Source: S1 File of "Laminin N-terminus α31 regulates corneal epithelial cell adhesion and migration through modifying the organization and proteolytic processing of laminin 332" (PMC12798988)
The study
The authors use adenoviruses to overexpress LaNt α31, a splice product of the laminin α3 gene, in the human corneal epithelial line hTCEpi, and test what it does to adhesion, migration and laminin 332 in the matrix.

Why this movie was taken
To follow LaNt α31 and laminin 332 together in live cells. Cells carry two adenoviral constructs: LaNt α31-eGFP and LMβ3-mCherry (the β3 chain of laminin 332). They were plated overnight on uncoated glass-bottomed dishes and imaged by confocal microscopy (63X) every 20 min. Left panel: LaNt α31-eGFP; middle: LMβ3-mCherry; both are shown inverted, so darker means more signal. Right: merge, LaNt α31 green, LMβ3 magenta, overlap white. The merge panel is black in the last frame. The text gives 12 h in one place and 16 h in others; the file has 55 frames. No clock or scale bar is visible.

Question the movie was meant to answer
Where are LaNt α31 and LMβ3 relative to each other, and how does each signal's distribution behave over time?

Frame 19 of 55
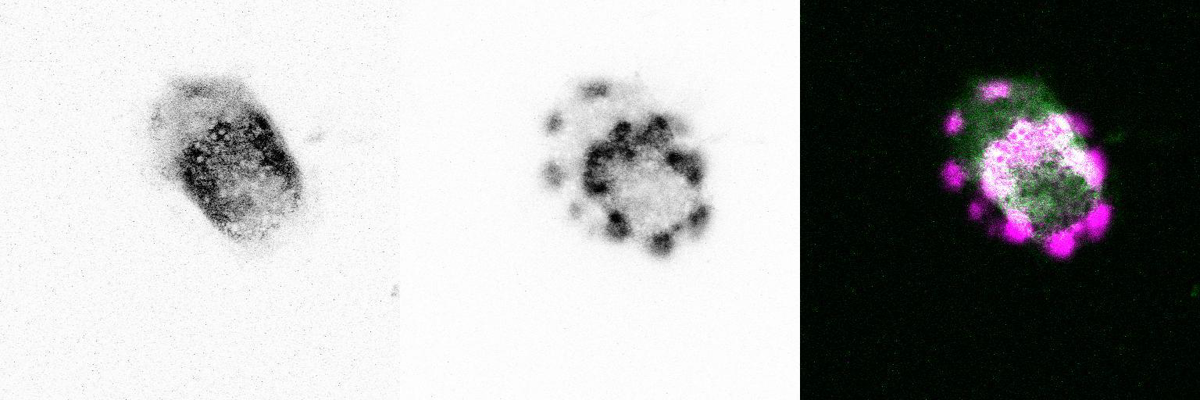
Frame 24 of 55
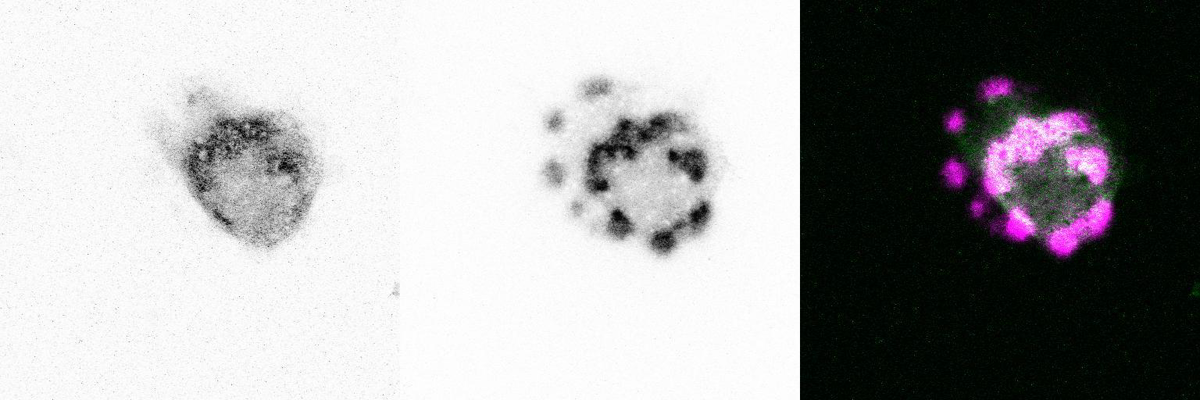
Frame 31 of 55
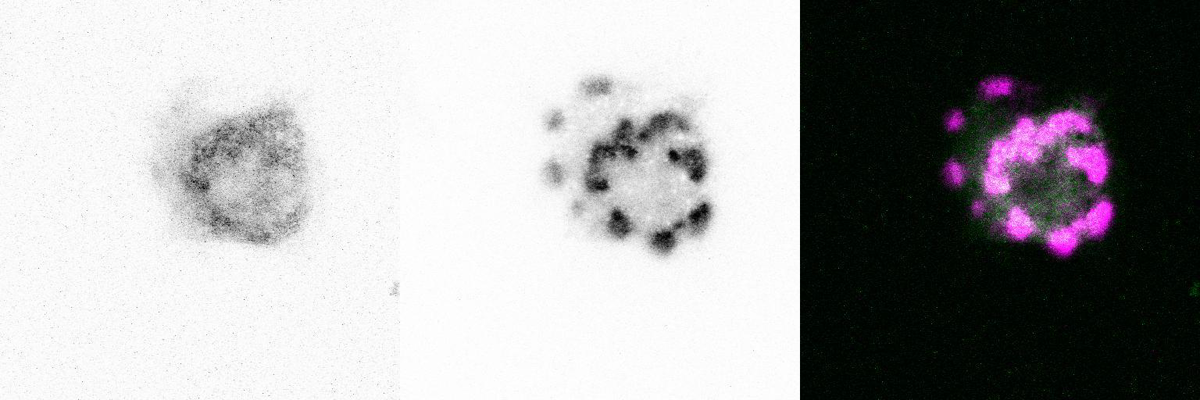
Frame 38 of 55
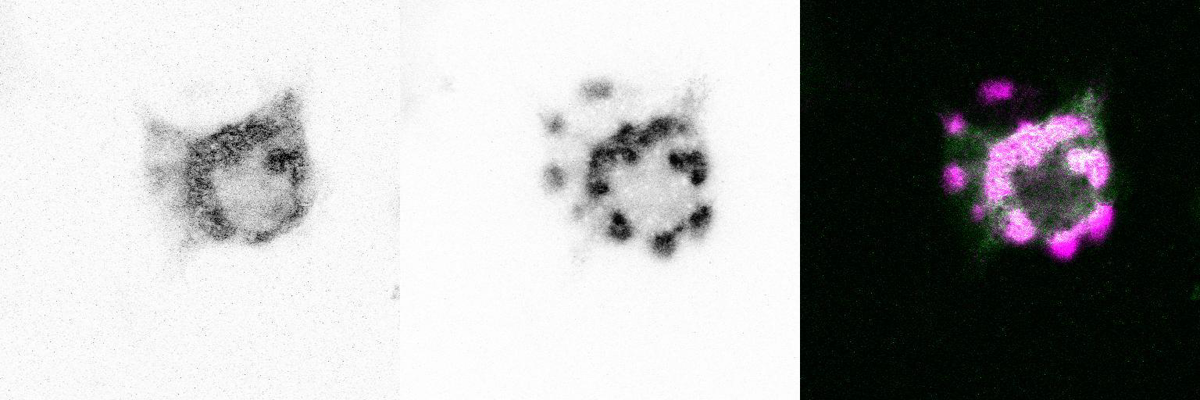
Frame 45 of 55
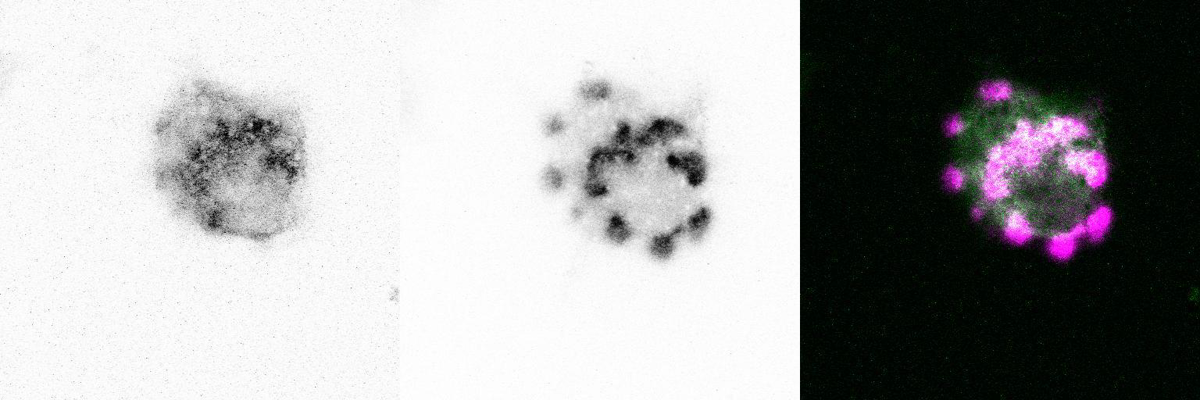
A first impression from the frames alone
New laminin material builds up at a repeatedly visited corner with almost no LaNt α31. The frames show a faint, wispy LMβ3 deposit growing outside this corner, where the cell extends horns or spikes at frames 13, 38 and 44. It stays when the body pulls away (frames 47-53). Its texture is filamentous or foamy, unlike the smooth older patches, and it carries little LaNt although the cell expresses LaNt. If LaNt entered the matrix together with laminin, the newest laminin should carry it. My inference is that LaNt joins later or only under cell contact, or that the material is laminin on retraction fibres rather than mature matrix.

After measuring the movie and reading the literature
Laminin patch grows slowly where cell edge returns
In one filmed cell, one small new patch of laminin slowly brightened on the glass near a corner the cell kept revisiting, and it showed no clear shortage of LaNt α31 compared with five older laminin patches seen when the cell had moved off them.

This is one spot in one cell in one movie. There was no membrane marker, extraction of this cell, bleed-through control or second cell, so what the spot is made of remains inferred.

The first reader saw laminin building up at one corner, and new laminin lacking LaNt α31. The first is right with corrections; the second is not supported.

The stage drifts about 8 x 11 pixels, so I registered the movie. A fixed spot about 20 pixels wide then appears at the upper-right corner. In the 36 frames when the cell was off it, LMβ3 rose from 6.5 to 27.6 (rho 0.91) while GFP stayed flat. The rise held at three cell-mask thresholds. Twelve of 17 rim positions stayed low, but neighbouring ones rose, and one old patch, p1, brightened by about a fifth. A fourfold, local rise is not easily explained by focus or haze.

It did not begin at frame 13: that horn left nothing (37, then 5.5). Growth shows from about frames 20-24. The conspicuous wisps are mostly cell: all seven sampled protrusions carried both colours, and six were near baseline one frame later.

Is material added during visits? I first found p=0.045, but the intervals differed in length. Per frame it is p=0.32, and 0.051 and 0.12 with other masks. The direction fits; the claim is withdrawn.

The LaNt argument needed a control: old laminin when uncovered. It too looks magenta. With the cell's halo subtracted at matched distance, GFP per LMβ3 was 0.11-0.13 at the spot over four late frames, against 0.07-0.12 in five old patches after frame 22 and 0.04-0.07 earlier. Against me: the loosest mask admits two more late frames, both with the cell within 4 pixels, and neither shows any GFP excess. The signal is only about three grey levels. So no shortage of LaNt is shown; equality is not proven. The green could also be mCherry bleed-through. In that case LaNt is undetected in new and old alike, and the inference from 'new laminin lacks it' still has no contrast to rest on.

The paper describes LaNt clusters forming and dispersing at LMβ3 sites, not a new site growing. Its maximum projection shows unlabelled wisps here, and its ECM extract strong LMβ3 with faint LaNt. The nearest paper opened, PMC3341393, shows laminin-332 left on trails and in edge spots in fixed cells. What remains new is one spot's time course and a LaNt ratio.

Verdict: a modest, probably genuine case of laminin deposition at a cell edge. The apparent absence of LaNt tracks where the cell is, not the age of the laminin, as far as these few grey levels can tell.

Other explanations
1. LaNt joins laminin later, or only under cell contact (first reader). 'Later' predicts a lower ratio at the new spot than in old uncovered patches. Measured 0.11-0.13 v 0.07-0.12, so no shortage; but 2 of 6 late frames with the loosest mask show no excess, and old patches' ratios are higher late than early (0.04-0.07 to 0.07-0.12), which fits 'later' weakly. 'Only under contact' cannot be separated from imaging the cell body. About 15%.

2. Membrane remnant, retraction fibre or migrasome cluster. For: foamy look; protrusions carry both colours there. Against: stationary, grows over about 30 frames, and its GFP/LM is well below that of protrusions (0.5-2.6). Untested: membrane marker. About 20%.

3. Focus, halo, drift or display. For: neighbouring rim sites and old patch p1 also brighten. Against: p1 gains about 20%, the spot about fourfold; 12 of 17 rim sites stay low; the spot is a local peak; p3, p4 and bot do not rise. About 5%.

4. Green at the spot is mCherry bleed-through or residual halo. Untested and not excluded: the lowest old-patch ratios (about 0.04) bound any constant bleed-through loosely. Then LaNt is undetected in both classes and there is still no new-versus-old difference shown. This concerns the green only and is compatible with the main explanation.

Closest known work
PMC3341393 (Kariya 2012, opened in passages): nearest. Migrating keratinocytes leave laminin-332 on their trails, slowly migrating cells leave spike- or arrowhead-like spots in a semicircle, and laminin-332 is first deposited in perinuclear or more peripheral regions. Same: laminin-332 spots left at cell edges. Differs: antibody stains of fixed cultures, no LaNt, no growth over time. What is left as new: a time course for one spot and its LaNt/LMβ3 ratio.

PMC12798988 (source, opened): same cell; reversible LaNt clusters at LMβ3 sites, LaNt in ECM extract. Differs: no growth of a new site, no ratio for uncovered patches.

PMC9788559 (LaNt review, opened in passages): LaNt α31 level changes laminin-332 organisation; no live co-deposition data in the passages read.

PMC10397319, PMC9786993, PMC5674152 (migrasomes/retraction fibres; search abstracts only, not opened): relevant to rival 2.

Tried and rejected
Unregistered viewing (drift). Whole-movie trace at the spot (mixes cell cover with deposit). Pixel correlation of the colours while covered (0.55-0.93; the cell body supplies both). Texture CV as proof of distinct material (too close). The step test of a check (p=0.045), withdrawn after correction for interval length (p=0.32, 0.051, 0.12; a post-frame-22 subset gave 0.012 at one threshold but only 3 intervals in one arm, and 0.18 and 0.15 at the others). GFP/LMβ3 pooled over all frames after 22 at the spot (0.14-0.20, single frames -0.19 to 0.66): not used as evidence because LMβ3 is still near haze level in mid-movie. Times in minutes are not used (12 h v 16 h v 55 frames). No frame failed the duplicate check.

